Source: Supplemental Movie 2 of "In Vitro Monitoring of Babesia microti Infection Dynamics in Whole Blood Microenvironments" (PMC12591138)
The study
The authors load blood from SCID mice infected with the intraerythrocytic parasite Babesia microti into open microchannels under oil (the µ-Blood device), where red blood cells (RBCs) form a monolayer, and follow infected cells outside the animal by confocal microscopy.

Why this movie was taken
To follow infected RBCs continuously rather than at separate time points. The blood was diluted 1:100 in PBS to lower cell density and kept at 37 °C in ambient air. The single panel is labelled as a B. microti-infected RBC. Grey is phase contrast; RBC cytosol grey level is used as a readout of haemoglobin (darker means more), though parasite and cytosol contrast can also invert with focal plane. Red is MitoTracker Orange, a dye for live mitochondria; RBCs have none, so it reports parasite mitochondrial activity. One frame every 5 min, time lapse of 10 h, played at 12 frames per second. Scale bar 2 µm. No clock is printed.

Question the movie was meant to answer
Do the cytosol, outline and mitochondrial signal of an infected RBC change over hours, and if so, when and how fast?

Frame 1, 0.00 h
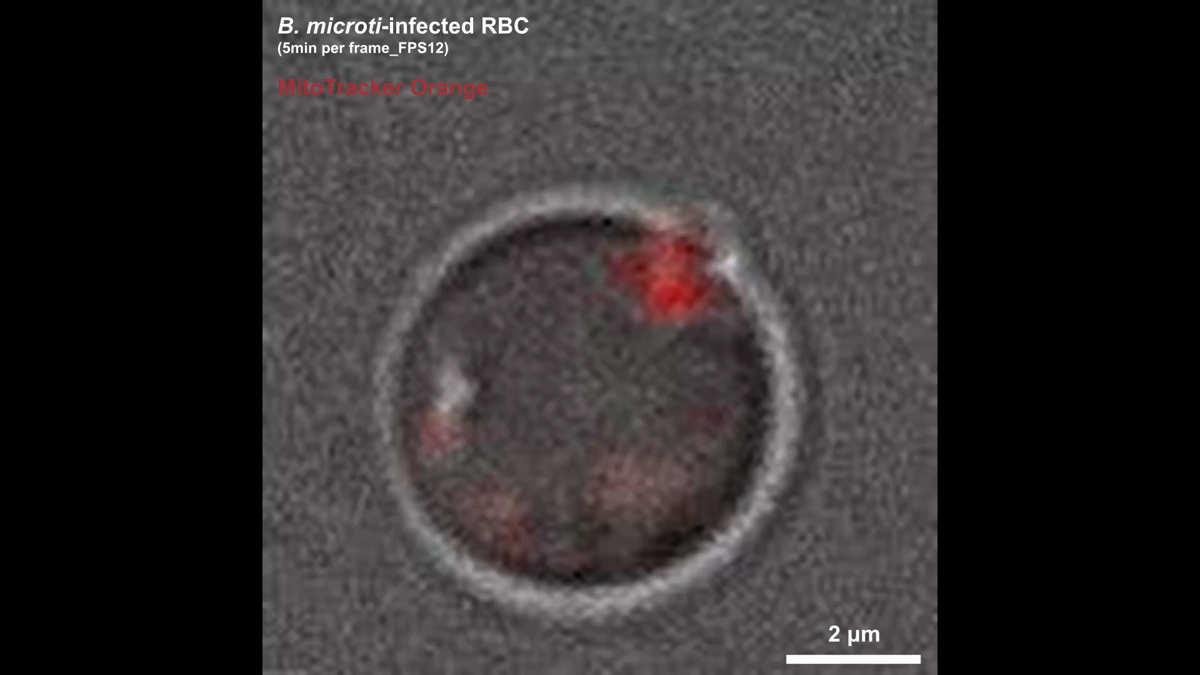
The system is a mouse red blood cell acting as host to *Babesia microti*. A mature RBC is essentially a bag of haemoglobin bounded by a membrane and a flexible spectrin skeleton, with no nucleus or mitochondria. From other work, the parasite invades, lies directly in the cytosol after losing its vacuole, takes up host material including haemoglobin, buds into two or four daughters, and leaves to infect new cells. MitoTracker Orange accumulates in mitochondria that hold a membrane potential, so here it reports energised parasites. The experiment asks how long host and parasite hold together outside the animal, in dilute PBS with few nutrients.

At the start the host appears intact: its outline is round and continuous, about 6 µm across, and its cytosol is somewhat darker than the surrounding medium, consistent with retained haemoglobin. Mitochondrial activity is strongest in one lobed cluster against the membrane, where the rim bulges slightly; the parasite may be pressing on the membrane there, though one frame cannot show egress or entry. Three or four weaker signals lie elsewhere around the periphery. They could be further parasites, daughters of one division, or mitochondria that are less active or out of focus, so the parasite number remains uncertain.

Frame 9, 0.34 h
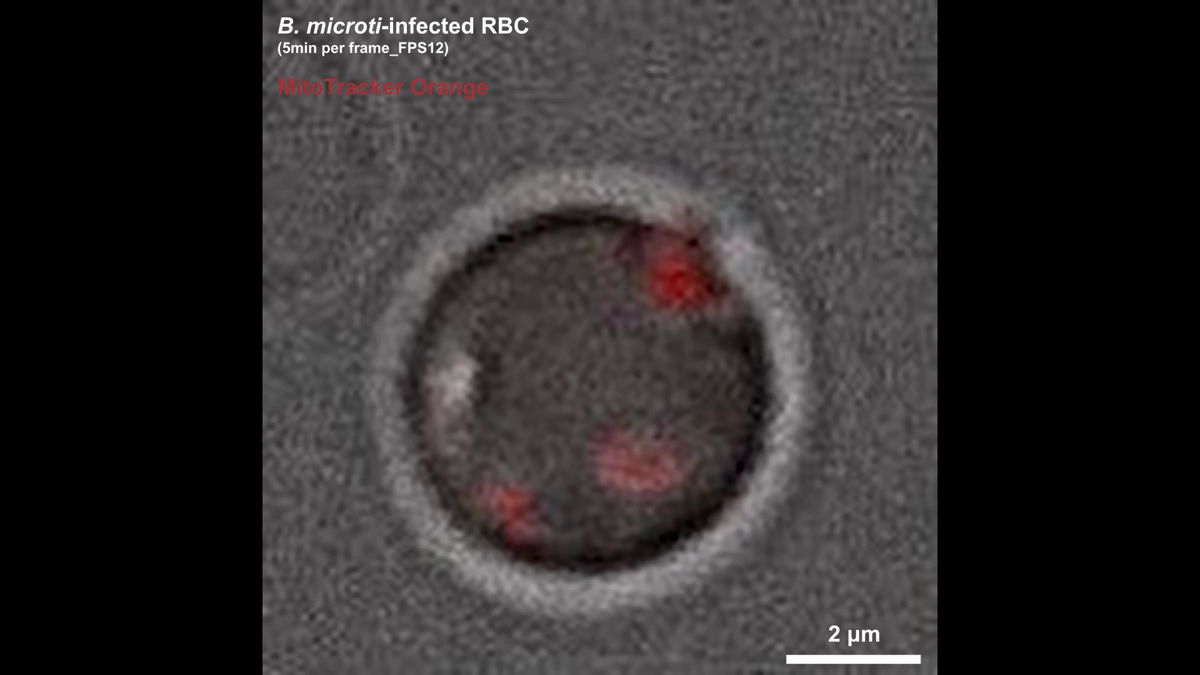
The host cell stays intact and its parasites keep energised mitochondria through these first 20 minutes. The membrane remains a closed circle and no parasite leaves. The cytosol darkens relative to the medium, from about 85% to 77% of its grey level, the opposite of what haemoglobin loss would give. The rim darkens and the halo broadens over the same period, so a focus change probably explains much of this: in the authors' companion movie, focusing through intact RBCs alone turns their cytosol from pale to dark.

The mitochondrial signals hold their places around the periphery, suggesting parasites that are settled rather than roaming the cytosol. Their balance shifts, however: the main cluster dims and shrinks toward a single compact spot, two weaker ones on the opposite side become about twice as bright, and the faintest two fade almost away. Mitochondria at different depths coming into or leaving the plane could do this, though a real redistribution of mitochondrial activity cannot be excluded. The persistence of the two sharper signals favours separate mitochondria, perhaps in separate parasites. The bulge beside the main cluster softens without opening, which weakens the idea of an imminent exit there.

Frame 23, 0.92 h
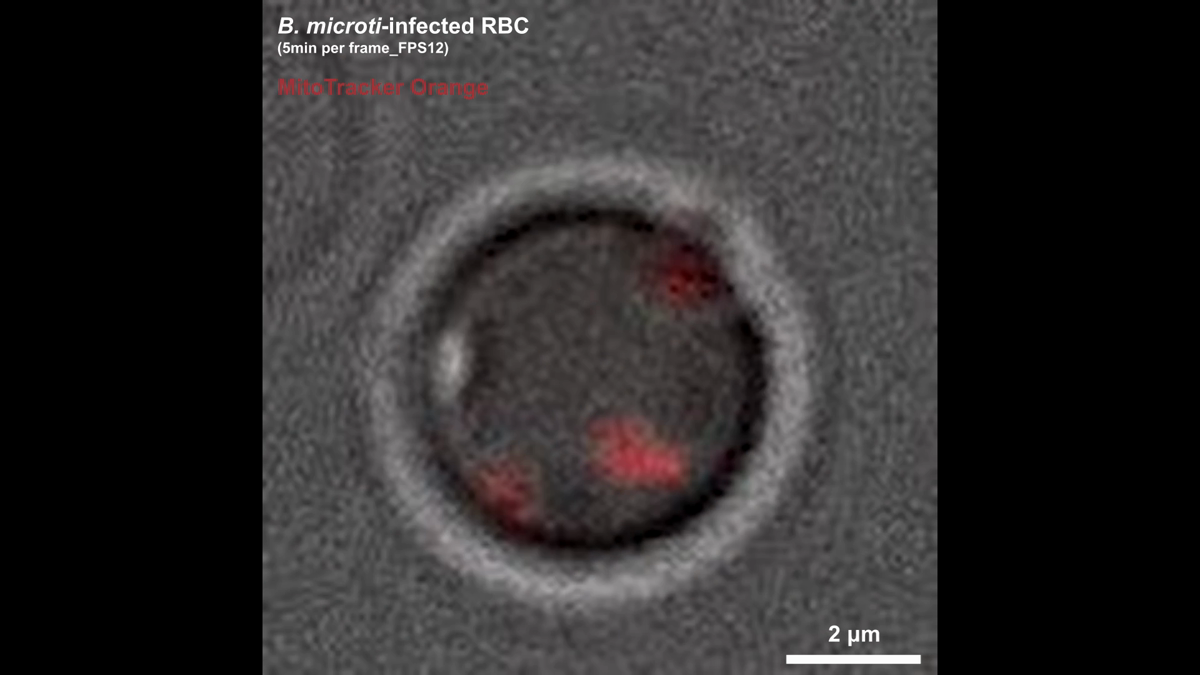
The parasites stay in place while their mitochondrial signals diverge, and the host around them remains closed and round, with no clear loss of haemoglobin. The initially dominant mitochondrion at the membrane dims steadily over these 35 minutes, while the one deeper in the cell brightens and ends as an elongated, slightly bent signal, now the strongest. The third, near the rim, becomes a little more diffuse.

Bleaching or dye loss across the whole cell would dim all of them, so it cannot explain opposite trends. Parasites at different depths in a slowly drifting focus probably can, especially as the dark rim and halo keep broadening. Real differences in membrane potential between parasites are also possible. The elongation could be a mitochondrion lengthening or turning into the plane, but no division is visible.

On the opposite flank, a phase-bright body narrows and has almost no MitoTracker signal left. It may be a parasite with an inactive or out-of-focus mitochondrion, or simply a refractile part of the host.

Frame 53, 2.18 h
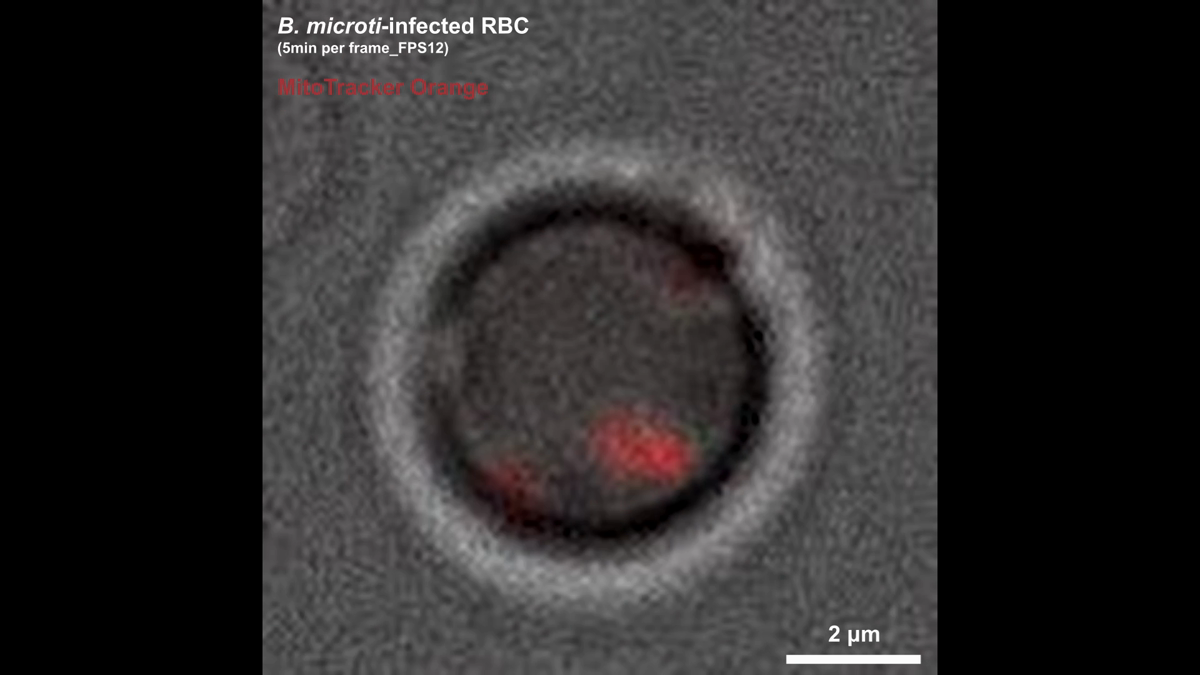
The host RBC is still holding its haemoglobin two hours in, while its parasites differ more and more in mitochondrial signal. The outline stays round and closed. The cytosol settles by about 1.4 h at roughly three quarters of the medium's grey level, a little darker than at 0.92 h, so neither lysis nor egress has occurred.

The parasite mitochondrion deeper in the cell brightens further until about 1.7 h, becomes a plumper oval and then roughly holds. The one that dominated at the start keeps fading gradually to a trace at the membrane, and from about 1.5 h its place in the rim is taken by a distinct dark mass, perhaps the parasite itself seen at a different focus. The third dims modestly but persists. MitoTracker Orange can bind mitochondrial proteins, so retained dye may partly record earlier membrane potential. Still, the deeper parasite probably remains energised despite the nutrient-poor PBS, perhaps living on host reserves.

On the opposite flank, the phase-bright body holds until about 1.3 h, then softens and almost vanishes by 2.18 h. It may have shifted out of plane or lost its refractive contrast. The thickening dark rim makes focus drift a strong alternative, so parasite death cannot be inferred.

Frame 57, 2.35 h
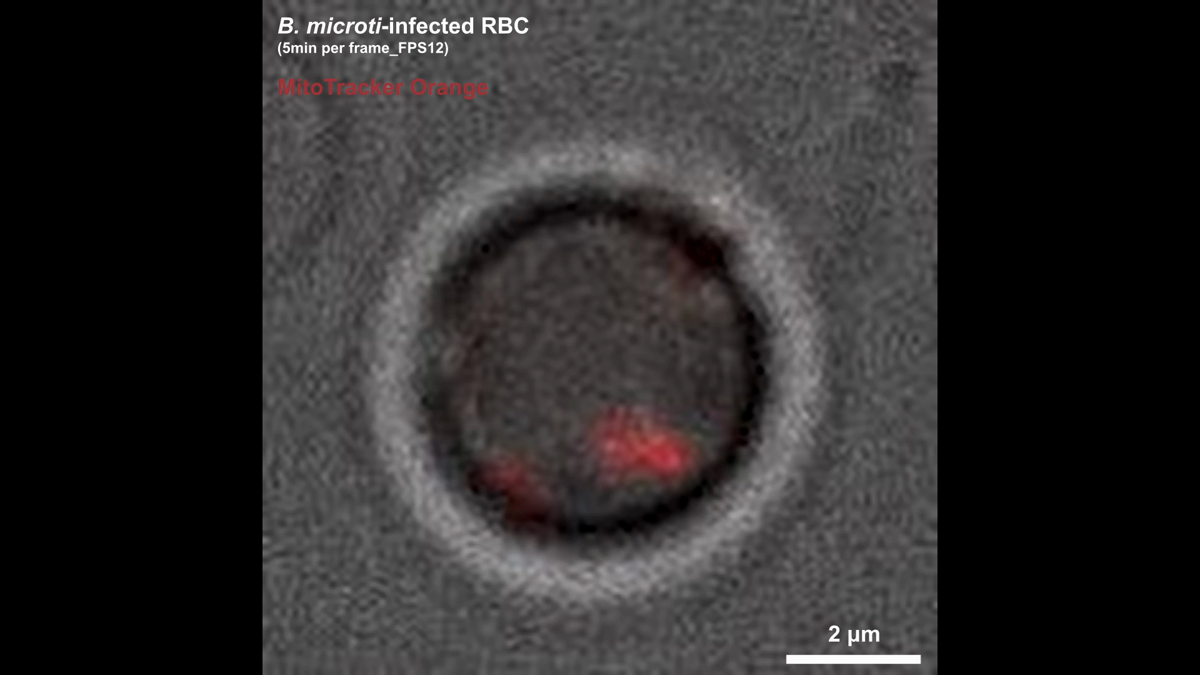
Host and parasites are essentially unchanged over these 10 minutes. The RBC's closed outline and darker cytosol show no lysis or detectable haemoglobin loss. The deeper parasite's mitochondrion keeps its place, oval shape and dominance. The third stays at the rim, and the first persists as a trace at the membrane. Small differences in their brightness and texture are no larger than frame-to-frame variation, so they say nothing firm about membrane potential.

The one slight change is on the flank that held the phase-bright body, where the pale interruption of the dark rim begins to fill in but is still visible at 2.35 h. A refractile parasite may be moving off the membrane or out of plane, but a small focus change would do the same, and no parasite is seen leaving. The steady positions suggest that any growth or division is slow on this timescale, or paused in PBS.

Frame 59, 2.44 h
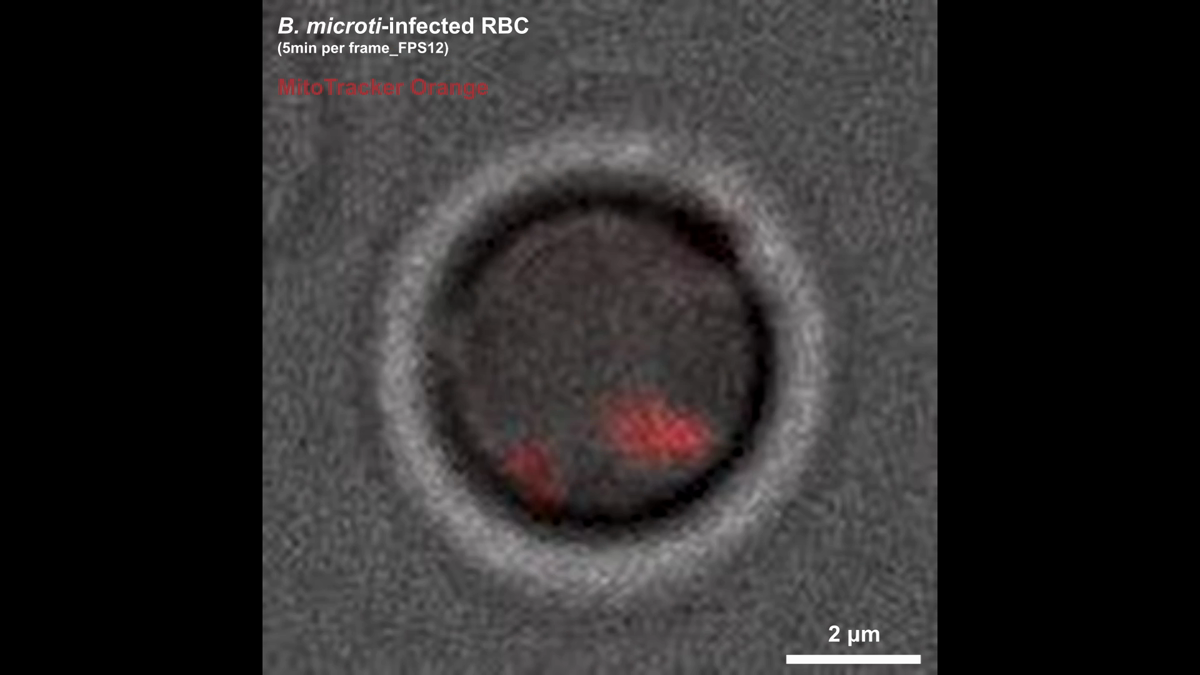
The host and its parasites remain together, and the third parasite's mitochondrion now gives a more compact, better-defined signal just inside the membrane. This happens in one step, between 2.39 and 2.44 h, after a pause with no visible change. The whole cell shifts by a fraction of a micrometre at the same moment and both strong signals move with it, so most of the displacement is cell or stage movement rather than parasites travelling through the cytosol. The sharper third signal probably reflects a small tilt or change of focus; a rapid rise in membrane potential is possible but less likely. The deeper mitochondrion stays the larger and stronger, and the first is barely detectable.

Faint pale texture inside the opposite flank, still present at 2.35 h, is now smoothed out, although the dark rim there remains paler than elsewhere. The outline is closed and a little more evenly round, and the cytosol stays dark, giving no evidence of lysis, egress or division.

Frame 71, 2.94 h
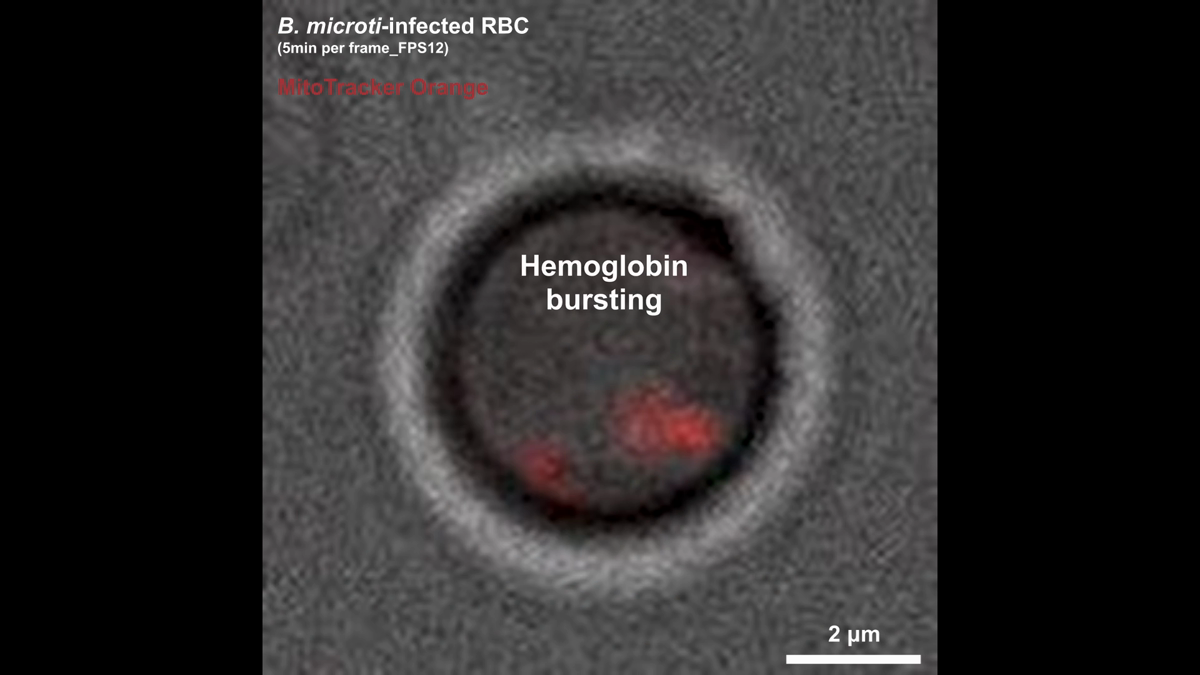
The host RBC is still closed and shows no abrupt haemoglobin loss up to 2.94 h, although the authors label it "Hemoglobin bursting" from 2.86 h. Bursting would mean that the membrane becomes permeable and haemoglobin escapes, so the cytosol should pale toward the medium. Here it remains about a quarter darker, with no change clearly beyond frame-to-frame variation, so the label probably marks the approach to a release that is not yet evident. The dark rim meanwhile becomes nearly continuous, as the pale gap on the flank that held the phase-bright body fills in gradually.

The deeper parasite's mitochondrion separates into a diffuse inner part and a brighter compact end toward the membrane, a pattern present by 2.52 h and kept since. This may reflect mitochondrial reshaping, a tilt, or two overlapping parasites; division is not shown. The third persists at the rim with no loss of brightness, so neither parasite has clearly lost its mitochondrial signal.

A body with MitoTracker signal appears beside the host only at 2.86 h and is gone one interval later. It is probably a drifting neighbouring cell, since both strong parasite signals remain inside and no breach is visible.

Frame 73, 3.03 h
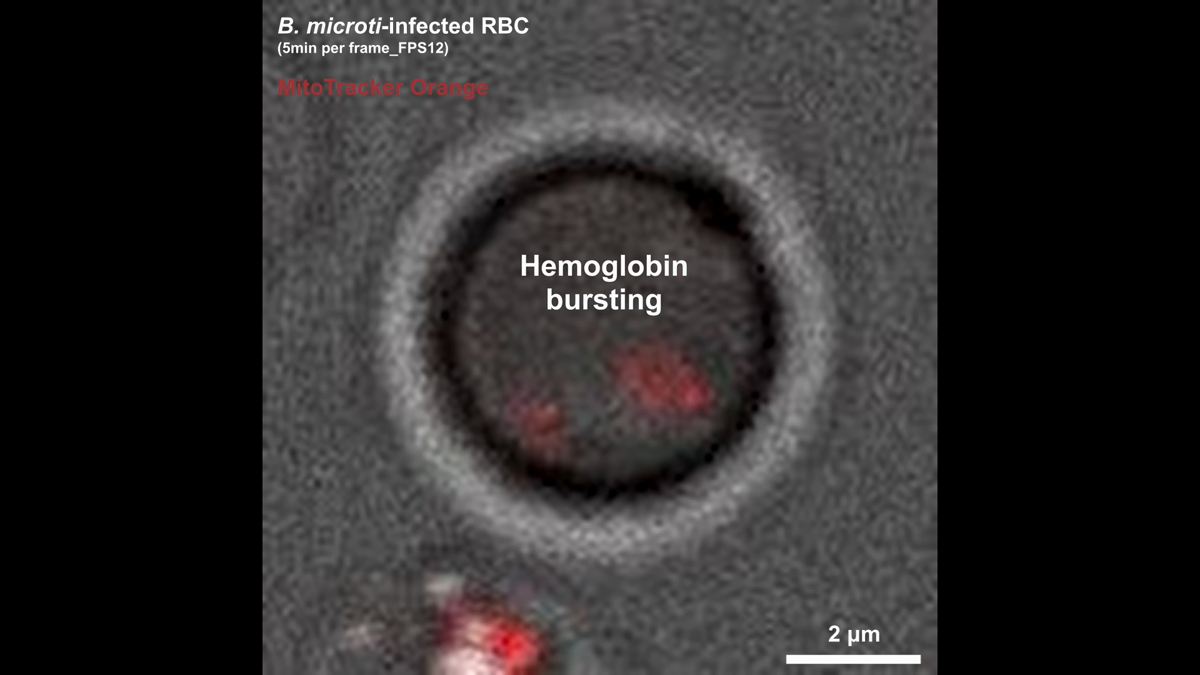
The host RBC still holds together and both parasites keep mitochondrial signal, so the haemoglobin release named in the label is not yet evident. The host's outline is closed and its diameter unchanged, giving no sign of the swelling that precedes osmotic lysis, and its cytosol remains darker than the medium with no clear overall paling.

The whole cell shifts by about half a micrometre, carrying both parasites with it. Their mitochondria move slightly farther than the rim, ending a little farther from the nearby membrane, which probably reflects a small roll of the cell. Both signals also dim, by about a fifth to a third, and the deeper mitochondrion's compact end stands out less. Tilt or focus could explain this; a falling membrane potential is possible but unproven.

A refractile body with strong MitoTracker signal now lies outside the host. It may be part of an infected neighbour, free parasites that drifted in, or a platelet, since platelets also carry mitochondria (PMC6828734). Its arrival could share a cause with the host's shift, such as local flow. Both tracked parasites are still inside, so it is not evidence of their egress.

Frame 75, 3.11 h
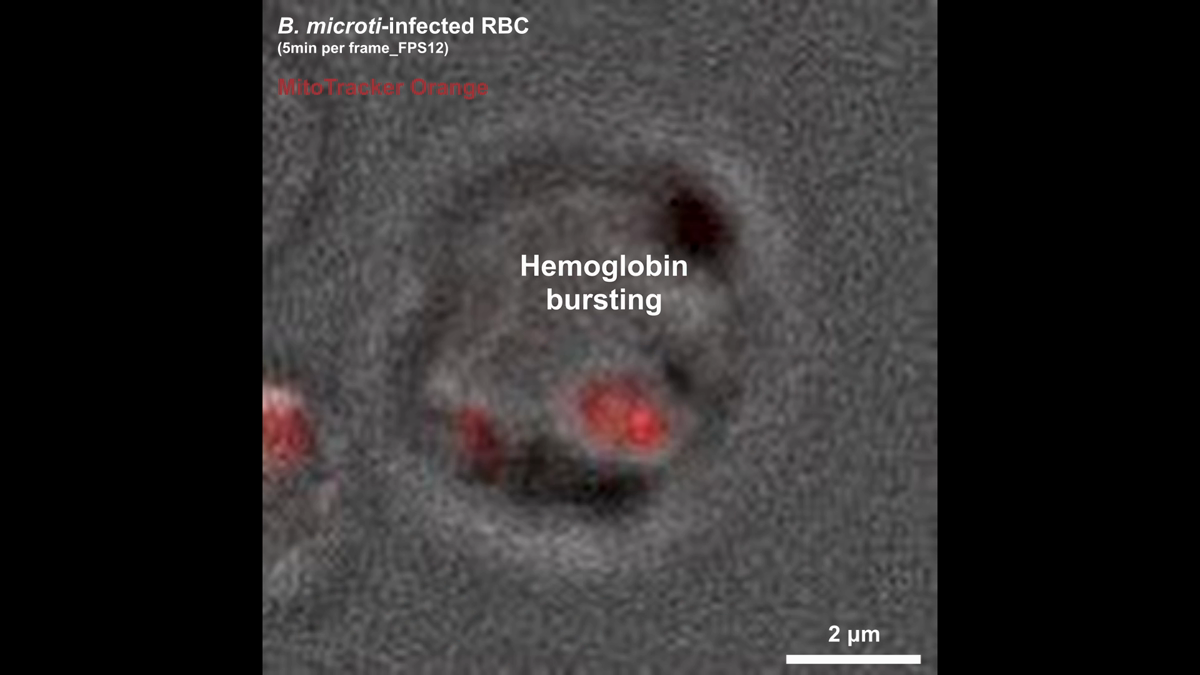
The host RBC now probably lyses, its membrane becoming permeable and letting haemoglobin escape within a single 5-minute step. Its cytosol pales from about 70% to 94% of the medium's grey level while the dark rim and halo collapse together, as expected when a cell loses the dense protein that gave it contrast. A focus change can alter RBC contrast too, but a faint curved edge beside the cell keeps its appearance across the step, so the field as a whole has not jumped out of focus. The faint, roughly circular outline that remains suggests a ghost of membrane and skeleton. There is no clear swelling, and no tear is resolved, so the cause could be parasite damage, host ageing in PBS or both.

Both tracked parasites remain within the outline, so haemoglobin is lost before they leave. The deeper one's mitochondrion brightens, its compact end standing out again; better focus or less absorption by haemoglobin could contribute, but its signal clearly survives lysis. Dark patches now stand out at the margin. *B. microti* bodies are optically less dense than haemoglobin-rich cytosol but denser than buffer (PMC4650620), so retained parasites should turn dark once haemoglobin leaves. The darkest patch lies where the first parasite's signal faded and again carries a faint MitoTracker signal, which supports this, though residual haemoglobin may contribute. The labelled body outside now lies on another flank.

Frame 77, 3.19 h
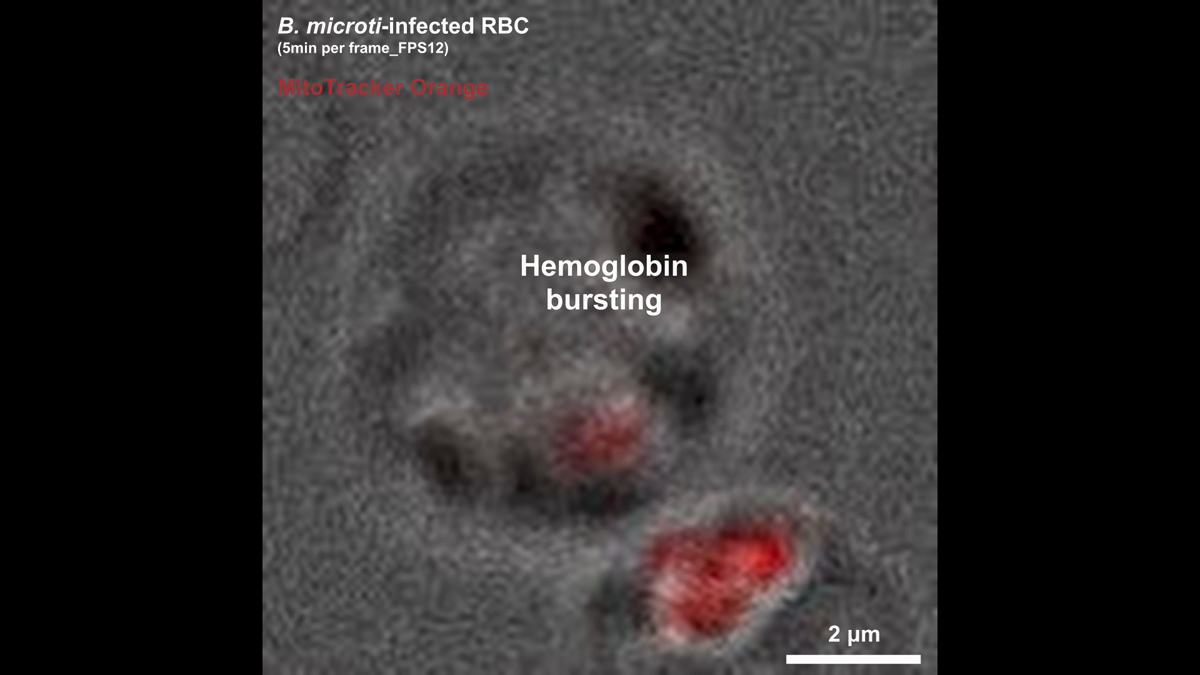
The lysed host persists as a ghost, and its parasites now show much weaker mitochondrial signal. The interior is close to the medium in grey level, consistent with haemoglobin loss that has not reversed, while a faint outline and dark patches remain at the margin. Within this 5-minute step the deeper parasite's mitochondrion falls to about half its brightness and loses its bright compact end, and the third drops to almost nothing. Exposure to PBS through a leaky membrane could depolarise them, but the ghost also shifts by about half a micrometre, so tilt or defocus could contribute.

A refractile body about 2 µm across, with strong MitoTracker signal, now lies just outside the ghost, close to the deeper parasite. It is probably drifting material rather than an escaped parasite: a similarly labelled body lay outside the host before lysis and on the opposite flank at 3.11 h, where it is now gone, and this one is larger than the lost compact end. It could be free parasites, part of an infected cell, or a platelet. In *B. divergens*, parasites can leave a cell within seconds (PMC6148197), so an exit between frames would be missed, but none through the membrane is seen.

